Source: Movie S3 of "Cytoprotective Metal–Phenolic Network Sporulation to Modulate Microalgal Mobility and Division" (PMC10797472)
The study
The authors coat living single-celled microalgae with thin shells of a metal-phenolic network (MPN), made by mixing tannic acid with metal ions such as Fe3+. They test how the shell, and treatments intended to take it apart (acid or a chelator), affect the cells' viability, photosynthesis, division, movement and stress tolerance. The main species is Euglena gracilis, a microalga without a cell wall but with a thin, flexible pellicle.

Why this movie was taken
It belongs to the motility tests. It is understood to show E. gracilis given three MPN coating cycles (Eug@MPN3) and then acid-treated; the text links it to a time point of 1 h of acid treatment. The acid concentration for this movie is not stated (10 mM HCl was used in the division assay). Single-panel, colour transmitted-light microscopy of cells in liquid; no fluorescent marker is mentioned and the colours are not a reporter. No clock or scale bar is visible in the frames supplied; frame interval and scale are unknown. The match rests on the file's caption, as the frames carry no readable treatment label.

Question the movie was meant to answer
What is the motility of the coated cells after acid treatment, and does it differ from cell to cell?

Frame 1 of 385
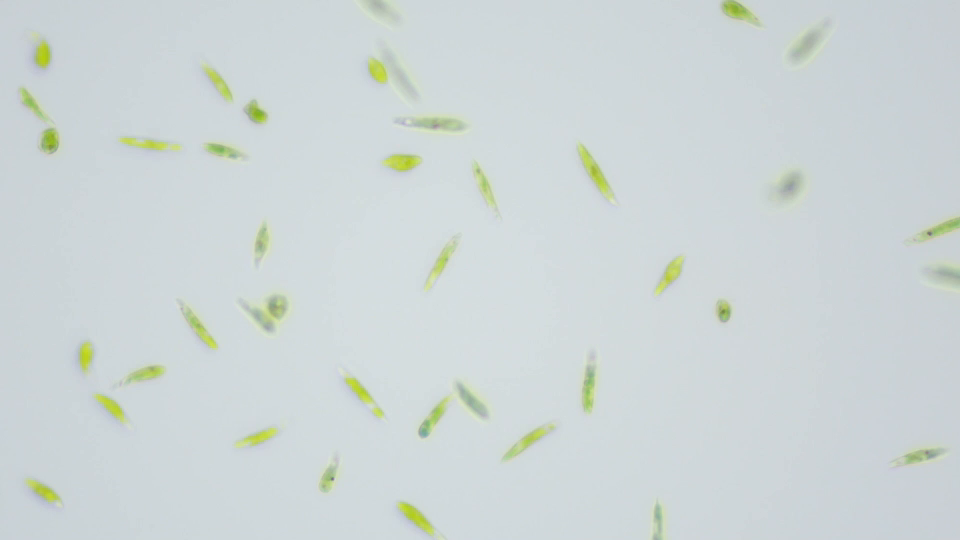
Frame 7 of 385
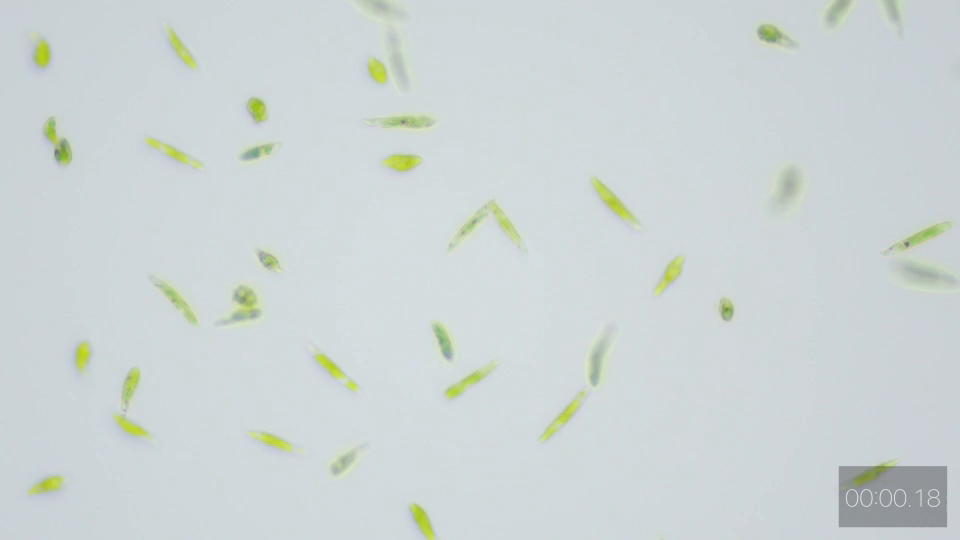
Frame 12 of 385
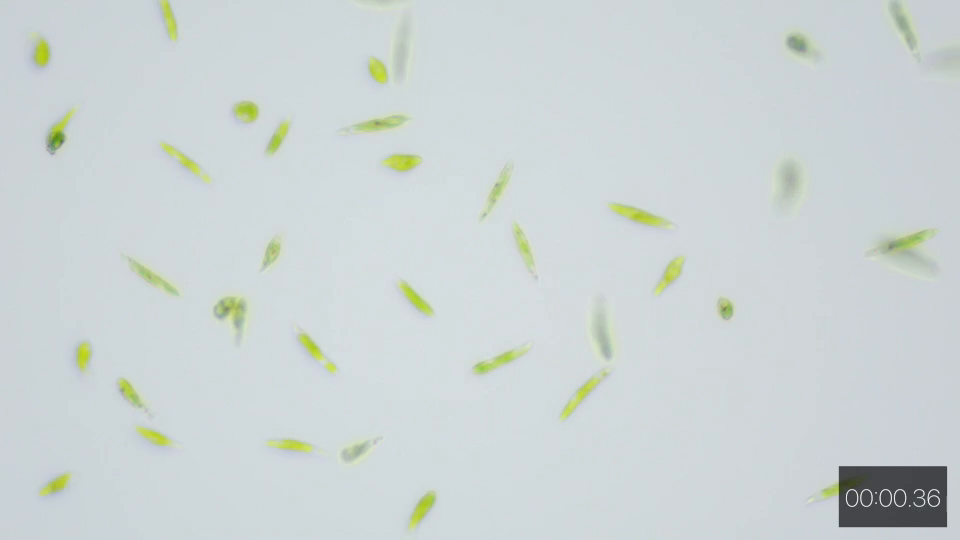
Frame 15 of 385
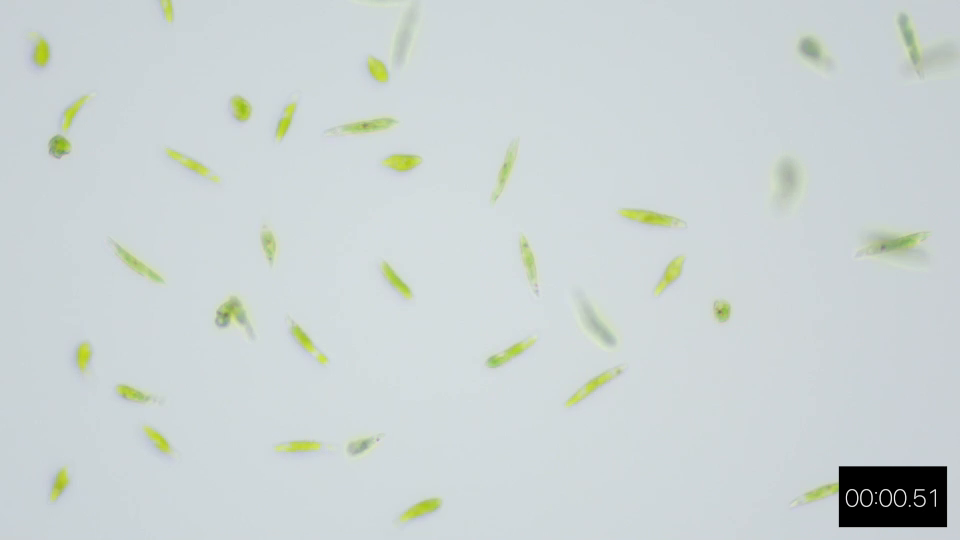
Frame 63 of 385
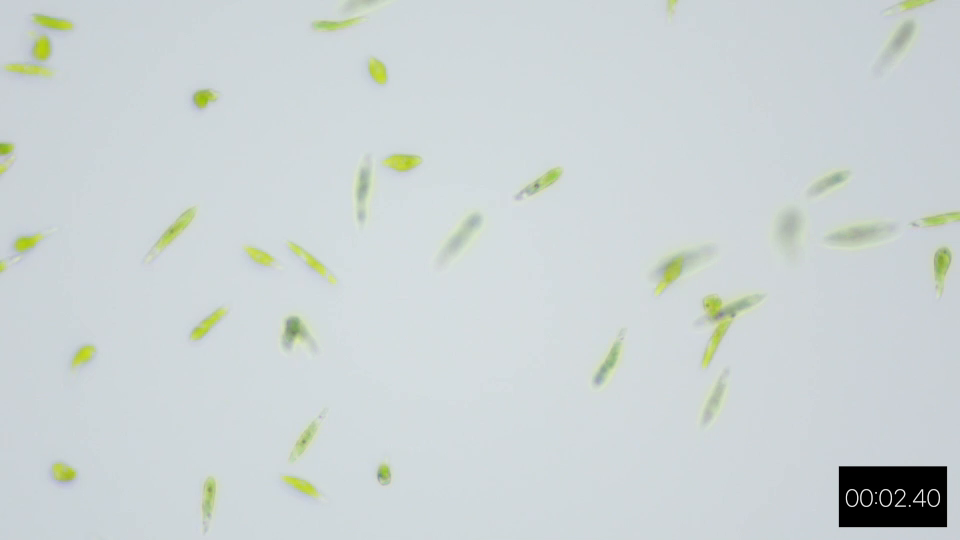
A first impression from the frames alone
A V-shaped pair swims as one unit, apparently with its open ends in front. Seen: two bodies keep a common contact point for nearly 10 s while other swimmers cross and separate. Once the pair moves toward the lower right (about frames 93-209) the joined apex appears to lie behind and the free ends ahead. Known: Euglena divides longitudinally from the anterior end, so late daughters are joined at the rear with free anterior ends. Inference: this polarity favours late division over random sticking by shell, and would imply that acid-treated cells can swim while finishing division. The pair is blurred for much of this time, so polarity is uncertain.

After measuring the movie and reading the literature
Two touching Euglena swim along together
In one acid-treated sample, two Euglena cells stay in contact for about ten seconds and travel with their free front ends ahead, but the rear of one lies against the flank of the other, and two uncoated cells in a control movie make a similar pair after meeting, so this is probably not a dividing cell.

What cannot be tested comes first: these files hold no nuclear stain, flagellar image or labelled shell, and neither the joining nor the separation of this pair is filmed. Everything concerns one pair.

The pair is real. Two bodies can be followed from frame 1 to the lower edge near frame 250, about 9.9 s, and form one connected object in 109 of 109 sampled frames at two thresholds and 99 of 109 at the strictest. They first tumble, one cell rounded against the flank of the other, then travel about 390 px in 185 frames, within the range of single swimmers. Immobile cells hardly shift; flow at the pair's depth was not measured.

The polarity guess holds broadly. In moving singles the pale end led in 24 of 27 tracks. The pair's free ends are pale and lie within 25-30 degrees of net travel, although for about ten frames (108-118) it slips sideways.

The step from polarity to division fails. In 7 of 7 landmark frames between 76 and 188 the rear of one cell lies beside the flank of the other, 37-56% of the way forward from its rear tip. That is the first reader's own refuter, cells joined at unmatched positions. The cells also differ in length and initially in shape. Against my reading, the contact is unresolved at frame 76, and after frame 224 the rears look level, so the contact rolls or slides, or blur hides a shared stem.

The useful control is in the paper's Movie S1. Two native, uncoated swimmers approach separately, touch at about frame 326 and are one object in 19 of 19 sampled frames to 400. They move pale ends first and briefly form a V with its apex behind. So open ends in front do not discriminate division from encounter, and shell is not required for such a pair. This is a single event; it scissors more, nearly stops from frame 376 and points apart at the end.

Published imaging reports E. gracilis motionless during division (PMC8537169), though flagella re-emerge after cleavage begins. The source paper draws division as a rear-joined pair (Fig. 3f) and reports recovered motion and generation time, but describes no swimming pairs in what I read.

My conclusion is an ordinary contact pair of two swimmers (about 85%), cause of contact unknown. It gives no evidence that acid-treated cells swim while finishing division.

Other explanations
1. Late longitudinal division (about 6%). For: free anterior ends broadly lead, the joint is behind, rears look level after frame 224, and the source paper's own schematic (Fig. 3f) draws dividing cells as a posteriorly joined pair with open anterior ends. Against: contact at unmatched positions in 7 of 7 landmark frames, unequal lengths, a rounded plus an elongated body at the start, and swimming speed within the single-cell range although division is reported motionless. A Y-shaped cell with a shared stem cannot be excluded in blur.

2. Residual MPN shell glues the two (about 20%, counted inside contact between separate cells). For: coated cells clump in Fig. 3a, and touch in Fig. S10 and Movie S2. Against: no fragment is visible at the joint and one native pair forms without shell. Untestable without label.

3. Overlap at different depths with no contact (about 5%). For: both are out of focus. Against: about 250 frames of co-travel and joint tumbling with similar blur.

4. Passive drift (about 4%). For: frames 108-118 move sideways, and flow at the pair's depth was not measured. Against: immobile cells stay put and singles go in many directions.

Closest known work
PMC8537169 (opened): live imaging of E. gracilis division. Same: species, and the link between motility and division. Different: no joined swimming pair is described in the passages read; cells are motionless during division (average 157 min in section 3.3; 26 divisions of the SM-ZK strain), the flagellum is retracted and daughters start swimming separately (38 min in one place, 18 min in others). It argues against a cleaving pair swimming normally, but flagella re-emerge 0.5-1 h after cleavage starts, so late movement while joined is not strictly excluded.

PMC10797472 (source, opened in part): same movie, no pair reported.

PMC10455851 (phenol and Euglena division) and PMC8075587 (Euglena flagellar beat): listings only, not opened. Seven searches found no paper describing co-swimming Euglena pairs.

Left as new: only that one contact pair lasted about 10 s while travelling in acid-treated cells, an incidental detail.

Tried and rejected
- Connected-component trackers lost the pair or jumped to a neighbour; not used.
- Capsule fits fail when other cells cross (R2 below 0.75), 35 of 42 kept; fitted lengths underestimate blurred tips and even kept fits vary from 20 to 55 px.
- Template tracking of a blurred slow cell as a flow control failed after about frame 73, and one immobile-cell track was lost.
- A round plus elongated contact at upper left (frames 7-16) separates by frame 19, so it is a brief encounter and not a second pair.
- Native V shapes in early Movie S1 frames are a swimmer crossing an immobile cell.
- No exhaustive count of pairs per movie was made; crossings are too frequent for the tracker.

